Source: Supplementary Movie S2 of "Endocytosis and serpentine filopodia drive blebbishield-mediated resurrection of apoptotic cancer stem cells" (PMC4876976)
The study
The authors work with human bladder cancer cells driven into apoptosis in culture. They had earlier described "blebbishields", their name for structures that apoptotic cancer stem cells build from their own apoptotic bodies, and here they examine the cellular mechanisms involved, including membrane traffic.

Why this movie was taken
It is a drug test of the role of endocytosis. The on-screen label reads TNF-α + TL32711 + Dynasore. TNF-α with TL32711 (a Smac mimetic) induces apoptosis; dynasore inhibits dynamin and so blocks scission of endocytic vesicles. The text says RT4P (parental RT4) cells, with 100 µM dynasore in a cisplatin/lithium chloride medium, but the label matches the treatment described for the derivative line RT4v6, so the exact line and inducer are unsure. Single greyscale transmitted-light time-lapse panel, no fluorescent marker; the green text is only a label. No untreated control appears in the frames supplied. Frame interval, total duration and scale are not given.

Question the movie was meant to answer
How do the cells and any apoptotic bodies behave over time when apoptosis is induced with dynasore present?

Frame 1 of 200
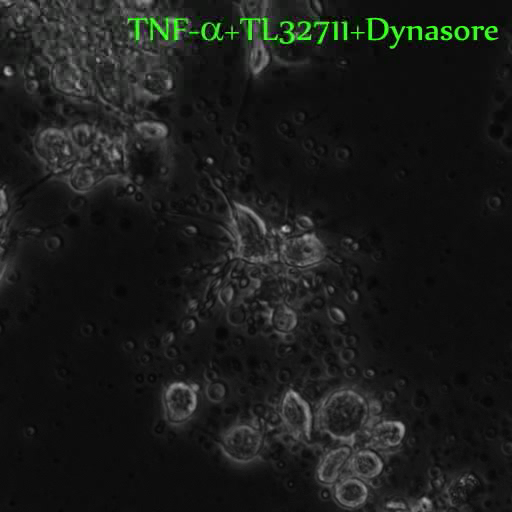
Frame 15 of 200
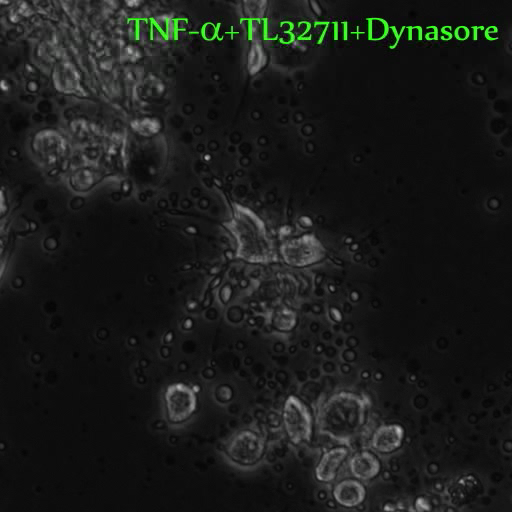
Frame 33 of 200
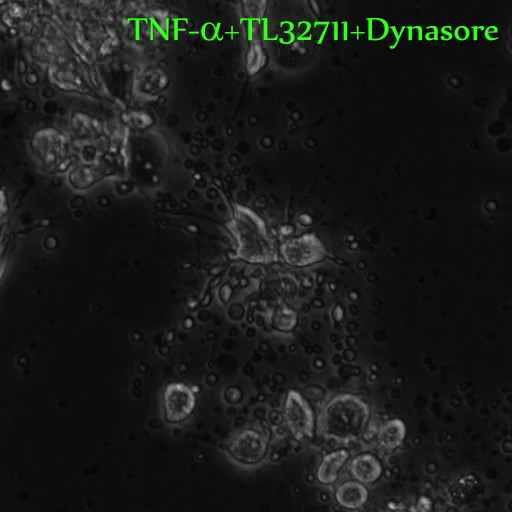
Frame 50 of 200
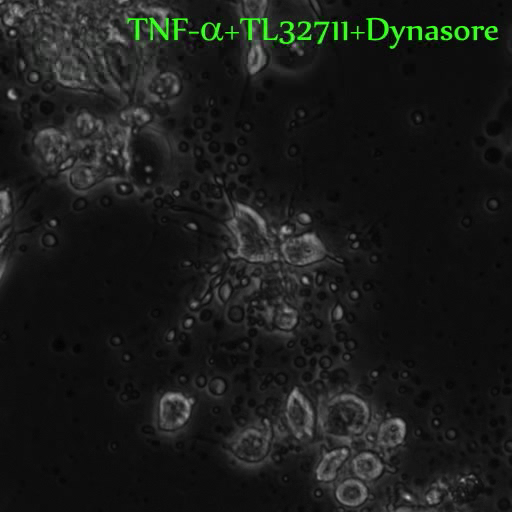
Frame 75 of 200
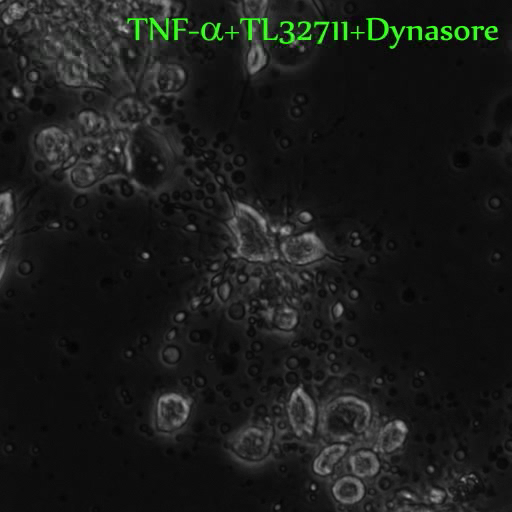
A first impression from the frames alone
Giant translucent compartments recur beside small refractile cells and persist without bursting. Large, smooth, low-contrast compartments are seen at more than one site, at least two next to a small bright cell. The best-seen one lasts the whole movie and holds a few refractile particles that change place and from about frame 131 sit near its border. Ordinary apoptotic blebs are smaller and often retract. In other systems, caspase-3 cleavage of gasdermin E, or necroptosis when caspase-8 is limited, gives large balloons after TNF-type stimuli, so the death here may not be purely apoptotic. A swollen vacuole caused by disturbed membrane traffic is also possible.

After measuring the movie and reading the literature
Pale compartments in dying cultures: possibly spread cells
Large pale compartments really do persist among these dying bladder cancer cells, but the best-seen one narrows without swelling, similar ones appear in the paper's own picture without the endocytosis drug, and flattened cells are a likelier explanation than death balloons.

The decisive tests cannot be run: no depth, dye or matched control movie exists. What follows is what one phase-contrast movie can show about a culture of bladder cancer cells dying in TNF-alpha, a Smac mimetic and dynasore.

Large pale compartments are there. I count four. Two last all 200 frames, one partly hidden by the label. A third opens from a V-shaped walled strand by about frames 168-180, and a fourth enters at the right edge. None of the four is seen to burst. Two contain moving bright granules. The pairing with a small bright cell is weaker than stated: it holds throughout for one of four, because the bright body capping the best compartment moves away by about frame 113.

The proposed death balloon is not supported by the best-seen case. Compartment 1 narrows at the top from 45 to 23 px, keeps its middle width, and ends with the area it began with (1190 and 1172 px2). It is drawn out, not inflated. It resembles spread cells in Movies S1 and S4, which have dark bodies and haloed edges, and a faint central spot shifts with it.

The paper's Figure 4a, in the panel with TNF-alpha and TL32711 but no dynasore, shows similar dark-centred compartments with pale borders, one touching a small bright cell. This is one still field, so it shows that dynasore is not required for the appearance, not how often it occurs. The passages read do not discuss it.

Several measurements go against a spread cell. The interior is as dark as empty medium and smoother than the S1 cell. The dark core's area, solidity and circularity rise. No compartment shows a clear nucleus. My texture-correlation test failed its null. Compartments 3 and 4 are smoothly rounded and open or advance during the movie, so swelling is not excluded for those two.

I give flat or retracting cells about 50%, a lytic balloon 17%, enclosed medium 15% and a vacuole 8%. Gasdermin, necroptosis and membrane traffic are all untested. Caspase-3-driven ballooning (PMC5216131) and secondary necrosis after Smac mimetic plus TNF-alpha in blebbishields (PMC4979437) are already published, and a giant vacuole in another system was suppressed by dynasore (PMC11542918). Little would be new either way. A z-stack with membrane dye and propidium iodide would decide.

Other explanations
A. Lytic or secondary-necrotic balloon (gasdermin E or necroptosis), about 0.17. For: smooth, rounded, late-opening compartments 3 and 4; secondary necrosis with Smac mimetic plus TNF-alpha reported in blebbishields (PMC4979437). Against: compartment 1 shows no net area growth and narrows; 0 of 4 burst. Not excluded for 3 and 4. Gasdermin, MLKL and permeability are untested.

B. Giant fluid vacuole from disturbed traffic, about 0.08. For: granules moving in a low-contrast interior (2 of 4). Against: no surrounding cytoplasm with a displaced nucleus resolved; dynasore suppressed a giant vacuole in another system (PMC11542918); similar compartments without dynasore.

C. Medium enclosed between cells and halos, about 0.15. For: core equals medium grey. Against: closed outline kept while neighbours rearrange, granules stay inside or at the rim, faint co-moving spot. Not excluded.

D. Compression or label artefact: rejected for compartment 1; limits 2 and the upper part of 3.

Remaining about 0.1: mixture of kinds among the four, or something else.

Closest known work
Nearest: PMC4876976 (source; passages and figures opened). Same drugs and cell family, and Figure 4a already pictures similar compartments without dynasore. Left as new: only the time course of four compartments in one dynasore movie.

PMC4979437 (opened by keyword): Smac mimetic plus TNF-alpha causes secondary necrosis in blebbishields. Same laboratory and type of stimulus; no giant compartment in the passages read, no dynasore.

PMC5216131 (opened by keyword): caspase-3 cleavage of DFNA5/gasdermin E makes apoptotic cells balloon, and deletion gives many small apoptotic bodies. Other cells; protein and LDH evidence that is absent here.

PMC11542918 (opened by keyword): giant unilocular vacuole in suspended MCF-10A cells after actin disruption, suppressed by dynasore 100 uM. Suspension cells, opposite direction of drug effect.

Not opened, abstracts only: PMC4396812 (dynasore off-target effects); PMC4329815 (macropinocytic vacuolisation death).

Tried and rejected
Core grey level as cell-versus-fluid test: equals medium, uninformative. Radial profiles: two concentric bright and dark edges, not decisive. Texture correlation: failed its null. Granule mobility as proof of fluid: no frame interval, and steps overlap with bodies elsewhere (median 1.0-2.2 px). Roundness: circularity rises, so 'becomes less round' was dropped; only upper narrowing and no net area growth are kept. Automated rim position for compartment 4 in a check gave a non-monotonic trace and was not used; the profiles of a check were read instead. A texture script returned nothing and was rerun. No physical size: no scale.

